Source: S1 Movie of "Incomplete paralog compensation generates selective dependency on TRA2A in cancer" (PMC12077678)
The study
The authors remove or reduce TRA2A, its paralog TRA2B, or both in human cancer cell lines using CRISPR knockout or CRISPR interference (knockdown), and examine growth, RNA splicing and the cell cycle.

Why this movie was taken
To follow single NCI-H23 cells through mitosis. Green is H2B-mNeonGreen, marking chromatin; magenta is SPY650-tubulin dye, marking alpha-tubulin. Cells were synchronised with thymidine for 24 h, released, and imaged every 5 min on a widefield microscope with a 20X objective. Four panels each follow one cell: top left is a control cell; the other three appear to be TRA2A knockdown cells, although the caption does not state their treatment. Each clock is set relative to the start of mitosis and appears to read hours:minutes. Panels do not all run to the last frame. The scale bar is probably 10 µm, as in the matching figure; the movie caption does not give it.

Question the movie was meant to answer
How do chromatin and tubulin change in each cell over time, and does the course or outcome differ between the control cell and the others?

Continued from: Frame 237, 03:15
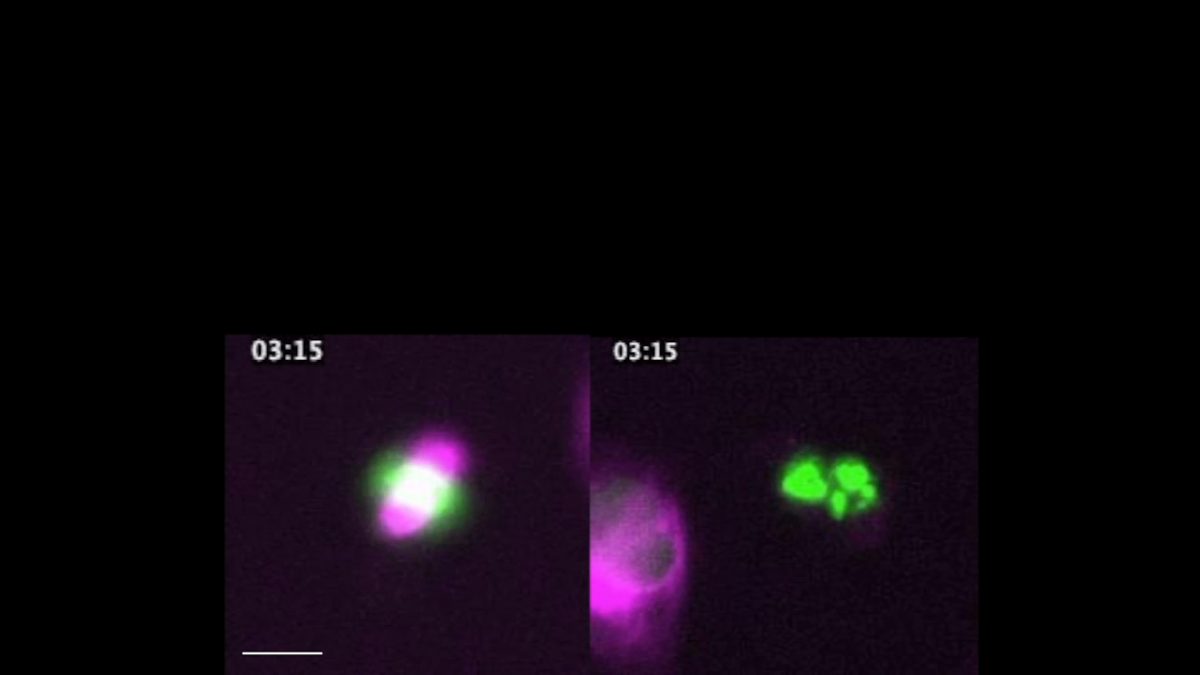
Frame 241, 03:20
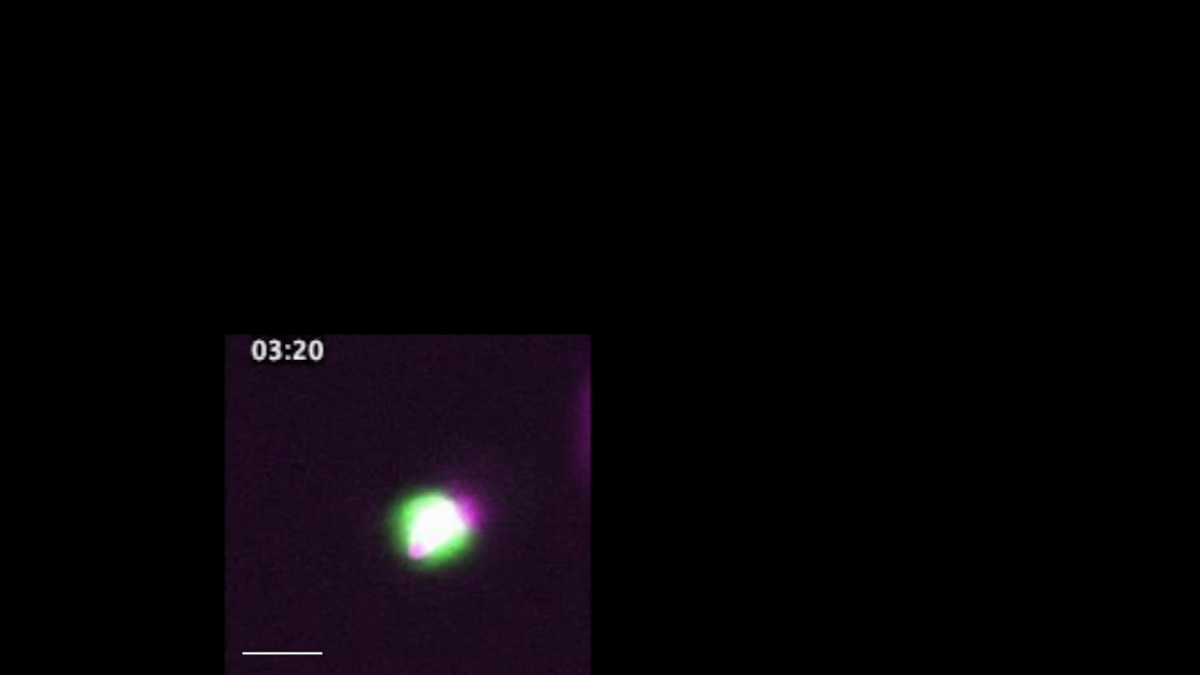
The lower-left presumed knockdown cell may be starting to lose its bipolar spindle, about 175 minutes after probable envelope breakdown. In one five-minute step its pole-to-pole tubulin shortens by roughly a third: one pole shrinks to a small tip and the other to a dim cap. H2B changes from a band across the spindle into a bright, rounder mass that surrounds most of the tubulin, and the whole assembly shifts by about half its own length.

Tilting toward end-on, which this spindle has done before, would also foreshorten the poles and spread the plate into a disc. Real spindle shortening with chromatin compaction is the alternative, and would resemble the start of the top-right cell's collapse, but strong tubulin remains. Neither two chromatin sets nor a reforming nucleus is visible, so neither anaphase nor slippage is evident.

The lower-right record ended at 03:15 with compact H2B clumps and no tubulin array, leaving death after division as its probable outcome.

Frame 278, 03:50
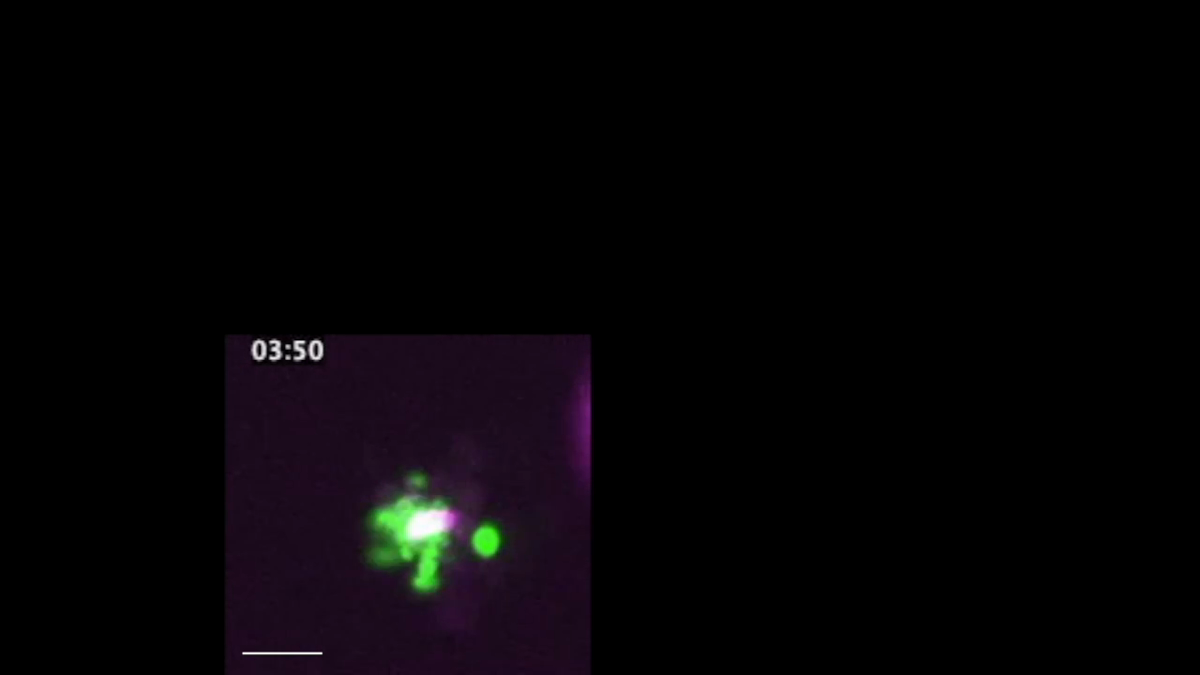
The lower-left presumed knockdown cell is probably dying in mitosis, breaking up its chromatin about 185–205 minutes after probable envelope breakdown without ever separating two chromatid sets. At 03:25 its chromatin still surrounds a short spindle with two small tubulin tips. By 03:30 the mass turns angular and puts out a projection, and by 03:35–03:40 smooth H2B bodies detach, while the rest becomes ragged. One body stays apart; the other is joined to the main mass by a lumpy column at 03:50.

Tubulin contracts into a compact rod, so the shortening at 03:20 now looks like early collapse rather than tilt alone. Unlike the top-right cell, this one fragments before losing its tubulin. Caspase activity and blebbing probably drive the breakup, and faint tubulin-dye lobes around the cell fit blebs. Cohesion fatigue could scatter chromosomes too, but rounded bodies several micrometres wide, if the bar is 10 µm, favour apoptosis. No reforming nucleus supports slippage.

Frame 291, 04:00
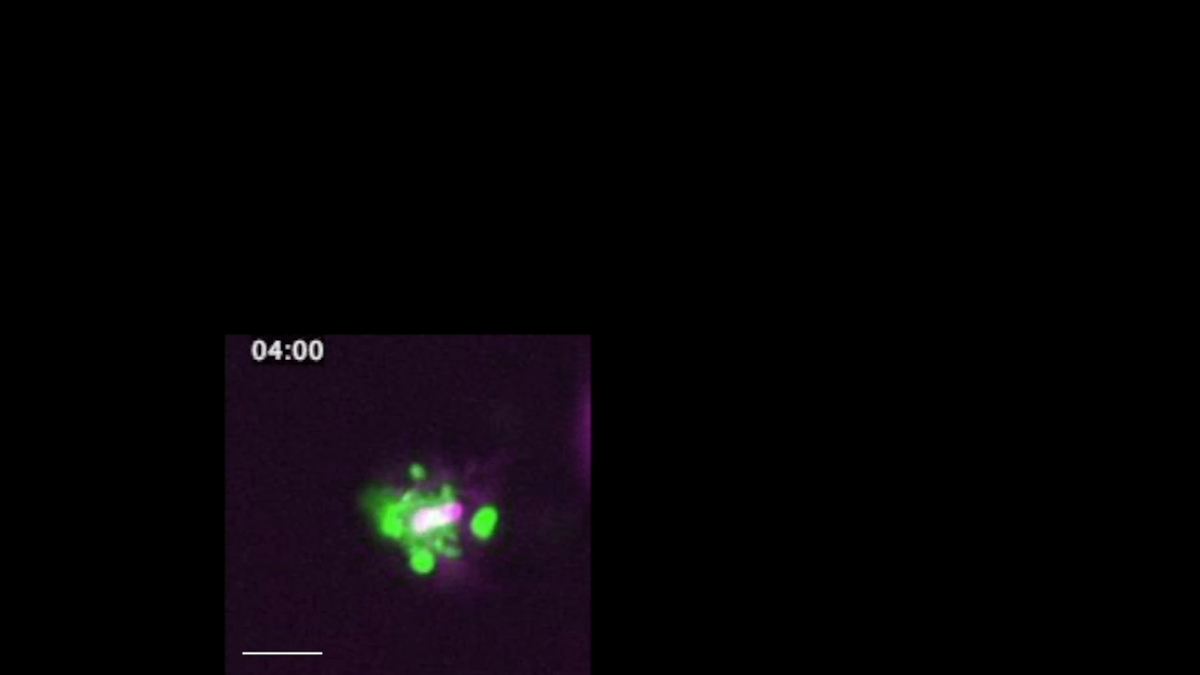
The lower-left presumed knockdown cell continues to break up, about 215 minutes after probable envelope breakdown, and death in mitosis is now its most likely outcome. Its chromatin is rounding into separate bodies: the lumpy column seen at 03:50 shortens around a bright knot by 03:55 and becomes a smooth ball by 04:00, while another compact body forms on the opposite side from the detached one. Finer fragments remain between them. Condensed apoptotic chromatin commonly rounds up this way, whereas cohesion fatigue alone should leave scattered chromosomes rather than large, smooth globules.

The tubulin rod persists with a clearer outline and less H2B over its middle, suggesting chromatin is moving off a collapsed spindle remnant, though refocusing could contribute. It no longer has two poles organising chromosomes. Faint tubulin-dye lobes around the cell change shape between time points, as expected of blebbing. No reforming nucleus or interphase array suggests slippage.

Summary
Dividing cells condense chromatin, attach it to a bipolar spindle and wait at the spindle checkpoint until every kinetochore is attached. They then separate chromatids and split. The control cell probably opened its nucleus around 00:10–00:15, formed a plate by about 00:35–00:40, entered anaphase by 01:00 and re-formed interphase nuclei and tubulin arrays. Its bridge had let go of one daughter by 02:50.

The three presumed TRA2A-knockdown cells all waited longer. The lower-right cell divided its chromatin by 01:35, about 70–75 minutes after probable envelope breakdown, against 45–50 in the control. Its daughters lost their cytoplasmic tubulin one after the other at 02:00 and 02:05, and their nuclei then shrank by about a third into compact H2B clumps. The top-right cell kept a chromatin halo around rounded tubulin, probably a rocking, nearly end-on bipolar spindle. Spindle and chromatin contracted from 02:00, tubulin was nearly gone by 02:15 and the chromatin fragmented by 02:35. The lower-left cell kept a bipolar spindle with probable polar chromosomes, stayed before anaphase for about 175 minutes, then shortened its spindle and fragmented from 03:30 to 04:00. These are probably two deaths in mitosis and one after division, inferred without a death marker.

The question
The movie answers this partly. Within these four cells, course and outcome clearly differ. The control separates its chromatin (01:00–01:05) and forms two interphase daughters (01:55, 02:55). The others stay before anaphase at 01:05. One separates later but ends as clumped H2B without tubulin arrays (02:15, 02:55). The other two never visibly separate chromatid sets and break up (02:35; 03:30–04:00).

The movie cannot attribute this to TRA2A loss: the treatment is inferred, there is one control, and the cells were probably selected. Time-zero stages also vary, although timing from envelope breakdown preserves the difference. Checkpoint activity and apoptosis remain inferred.

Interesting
1. Death comes early. The lower-right daughters fail within half an hour of a clean-looking anaphase, and the arrested cells collapse after about 2–3 hours. Mcl-1 loss, a known mitotic death timer, runs over several hours [PMC6120658], and HeLa cells arrested with a kinesin-5 inhibitor took about 18 hours to die [PMC3006339]. Damage carried in from before mitosis, a lowered death threshold or light stress could explain the speed. The collapse is clear; its cause is uncertain. A live caspase reporter, a membrane marker and caspase inhibition would separate death from furrow regression.

2. H2B-positive bodies appear near one pole of the lower-left spindle from about 00:50, and repeatedly until 02:45, up to four at once. They could be polar chromosomes that fail to congress, perhaps through weakened CENP-E or kinetochore function. I am fairly confident they are chromatin, less so of the cause. None is distinct after 02:45, yet anaphase does not follow. Confocal stacks with CENP-A and MAD1 markers, TRA2A rescue and splicing analysis of congression genes would test this.

3. Tubulin vanishes before fragmentation in the top-right cell, but a rod outlasts it in the lower-left. Death may follow different routes, or a bundled spindle may resist disassembly. The order is clear, but there is one cell of each. SPY-tubulin may itself stabilise microtubules, so tagged tubulin without dye, plus a caspase reporter in many cells, would help.

